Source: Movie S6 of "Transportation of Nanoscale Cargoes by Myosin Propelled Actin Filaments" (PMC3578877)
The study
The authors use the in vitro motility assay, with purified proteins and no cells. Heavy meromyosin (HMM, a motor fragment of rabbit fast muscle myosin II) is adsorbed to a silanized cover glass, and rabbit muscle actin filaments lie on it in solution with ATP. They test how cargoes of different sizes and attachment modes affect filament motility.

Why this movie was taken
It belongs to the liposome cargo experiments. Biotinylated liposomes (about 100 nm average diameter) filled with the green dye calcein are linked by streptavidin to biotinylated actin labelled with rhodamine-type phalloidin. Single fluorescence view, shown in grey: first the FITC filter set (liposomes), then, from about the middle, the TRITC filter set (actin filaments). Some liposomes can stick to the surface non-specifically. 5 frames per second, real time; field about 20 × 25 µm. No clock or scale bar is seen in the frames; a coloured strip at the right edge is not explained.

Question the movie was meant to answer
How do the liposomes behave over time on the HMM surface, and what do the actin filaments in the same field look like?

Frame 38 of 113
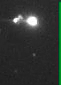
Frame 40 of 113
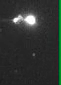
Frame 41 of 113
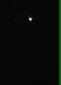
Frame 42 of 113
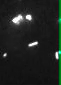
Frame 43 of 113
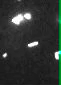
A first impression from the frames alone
The two large bodies reverse in relative brightness between the views, so the lobed mass must carry real actin while the travelling complex need not carry much. Seen: in the calcein view the travelling complex far outshines the lobed mass, and in frame 41 only its core survives at low signal. In the actin view the lobed mass is at least as bright, with a larger saturated area and wider halo. Its dimmer calcein lobe is also about as bright as the other lobe there. Established: bleed-through of one dye should keep roughly the same ratio between objects. Inference: calcein bleed-through cannot explain the lobed mass unless the complex lost most of its calcein, so the mass is actin-rich. The actin signal of the complex could be partly or mostly bleed-through. This sharpens the earlier notes, which treated bleed-through as equally possible for both. It also suggests a hypothesis: lipid-rich cargo on few filaments travels, while cargo linking many filaments of mixed polarity locks itself in a tug-of-war.

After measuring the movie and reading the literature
Stuck clump carries actin; moving clump unsettled
In this one field, a moving liposome clump far outshines a stuck clump in the liposome dye but is dimmer in the actin view, so the stuck clump must hold real actin, while how much the moving clump holds is not settled.

No calcein-only control, unsaturated data or second field exists here, so everything below concerns one moving complex and one stuck, lobed mass in one movie.

The reported reversal is real. Both cores are clipped, so I compared unsaturated halos. In the liposome (calcein) view the complex is about 7.4 times brighter than the mass; in the actin (rhodamine) view it is about 0.44 times as bright. Matched sectors agree in direction and size. A global display change cannot swap two bodies in one frame. Frame 41 adds little: it is a dark, probably clipped transition.

The first half of the interpretation holds for this one mass. If calcein leaks into the actin view by the same fraction in both bodies, the complex's own ratio is the ceiling: 0.20-0.27, single rings to 0.36. The mass shows 2.8-3.7, so leak explains about 7-13% of its light, or about 25% with the harshest usable reference, the dim early frames. The actin-only rod is invisible in the calcein view. The mass therefore carries real rhodamine, very probably on actin.

The second half, that the complex need not carry much actin, stays open. One of three fixed liposome spots is bright enough to measure leak: 0.10, null sd 0.033. That would explain about 40%, perhaps 70%, of the complex's light. The complex glides at 2-3 um/s, so some filament is attached, and the paper reads this signal as one or more filaments. The amount is unmeasured.

The wider idea, that lipid-rich cargo travels and actin-rich cargo locks, is untested. Against it, the complex parks by about frame 65 and stays, keeping its actin-view halo; its calcein is not seen after the switch. For it, in Movie S5 the 8 movers were brighter in calcein than 29 fixed bodies over whole tracks (p = 0.02), but not in each track's first ten frames (p = 0.14). Fixed-body bleaching and non-specific sticking, noted by the authors, could produce that. S5 has no actin view.

The two bodies differ more in calcein (about 7-fold) than in actin-view light (about 2-fold), so earlier calcein loss from the mass is an equally simple account. Why it is held is not shown.

The nearest paper is the source itself, opened: it reports the rolling complex with its actin and non-motile cross-linked filaments, and marks motile aggregates. Figures 4, S1 and S4, which show the liposome work, contain no two-channel comparison. What is new is that small measurement, and I score it low.

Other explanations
1. Mass is calcein bleed-through only. Against: its TRITC/FITC is about ten times the complex's; it would need bleed above 280%, where the best spot shows about 10%. For: none. 2%.

2. Complex lost most calcein at the filter change. For: FITC is not recorded after frame 41. Against: its FITC halo rose before the switch (44.6 to 86.0), its core is still seen in frame 41, and loss cannot make the mass bright in TRITC. 3% for the reversal as a whole; as a contributor to the complex's low TRITC light it cannot be tested.

3. All of the complex's TRITC light is bleed-through. For: best spot gives 0.10, that spot may differ from very concentrated calcein, and there are few controls. Against: 0.24 is about four null sd above 0.10. Gliding at 2-3 um/s needs filament but not its amount. 20%.

4. Clipping or display scaling. For: cores clip, exposure jumps at frames 41-42, halos are lopsided. Against: unsaturated rings in several sectors agree, and global scaling cannot swap two bodies in one frame. 2%.

5. Mass is calcein-poor from earlier leakage or bleaching, not specially actin-rich. For: bodies differ about 7-fold in calcein but about 2-fold in TRITC; many fixed S5 liposomes lost about half their flux. Against: no fall in the mass's FITC halo here (19.1 to 19.5 at radius 5). Contributor, about 40%.

6. Mass is held by non-specific sticking or inactive motor heads, not a tug-of-war. For: the paper reports non-specific binding. No test in this movie; at least as likely as a tug-of-war.

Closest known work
Nearest: PMC3578877 (source, opened). Same movie; reports actin on rolling large liposomes and non-motile cross-linked filaments. Left as new: only the two-channel comparison of one moving and one fixed body.

PMC3413815 (review, passages opened): warns of biotin-streptavidin inter-filament cross-links and cites liposomes carried by fascin actin bundles. Differs: bundles of many filaments do carry liposomes, so filament number alone need not lock cargo.

PMC8832490 (passages opened): biotinylated actin bound by streptavidin to giant vesicles on HMM pulls nanotubes. Differs: vesicle size, no actin-to-lipid load against motion.

PMC5461480 (search result only): myosin Va liposomes on fixed actin, the reverse geometry. Takatsuki 2011: seen only as a citation in PMC3413815.

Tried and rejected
Thresholded flux and clipped area as sole evidence: clipping. Frame 41 as a brightness ratio: black-level clip likely. Censored Gaussian fits: unstable, supporting only. First aperture bleed test: too noisy (null sd 18.9), replaced by template fit with injection. A single-sector ceiling from FITC frames 1-5 (0.86-6.16): unusable because that halo is nearly absent; replaced by all-sector rings. My first report said S5 calcein showed no separation between movers and fixed bodies; the count shows p = 0.02 over whole tracks, so that statement is withdrawn. I also withdrew 'stops at an unchanged TRITC/FITC ratio', since calcein was not recorded after the switch. Bleed tests on the two faint spots have no power.

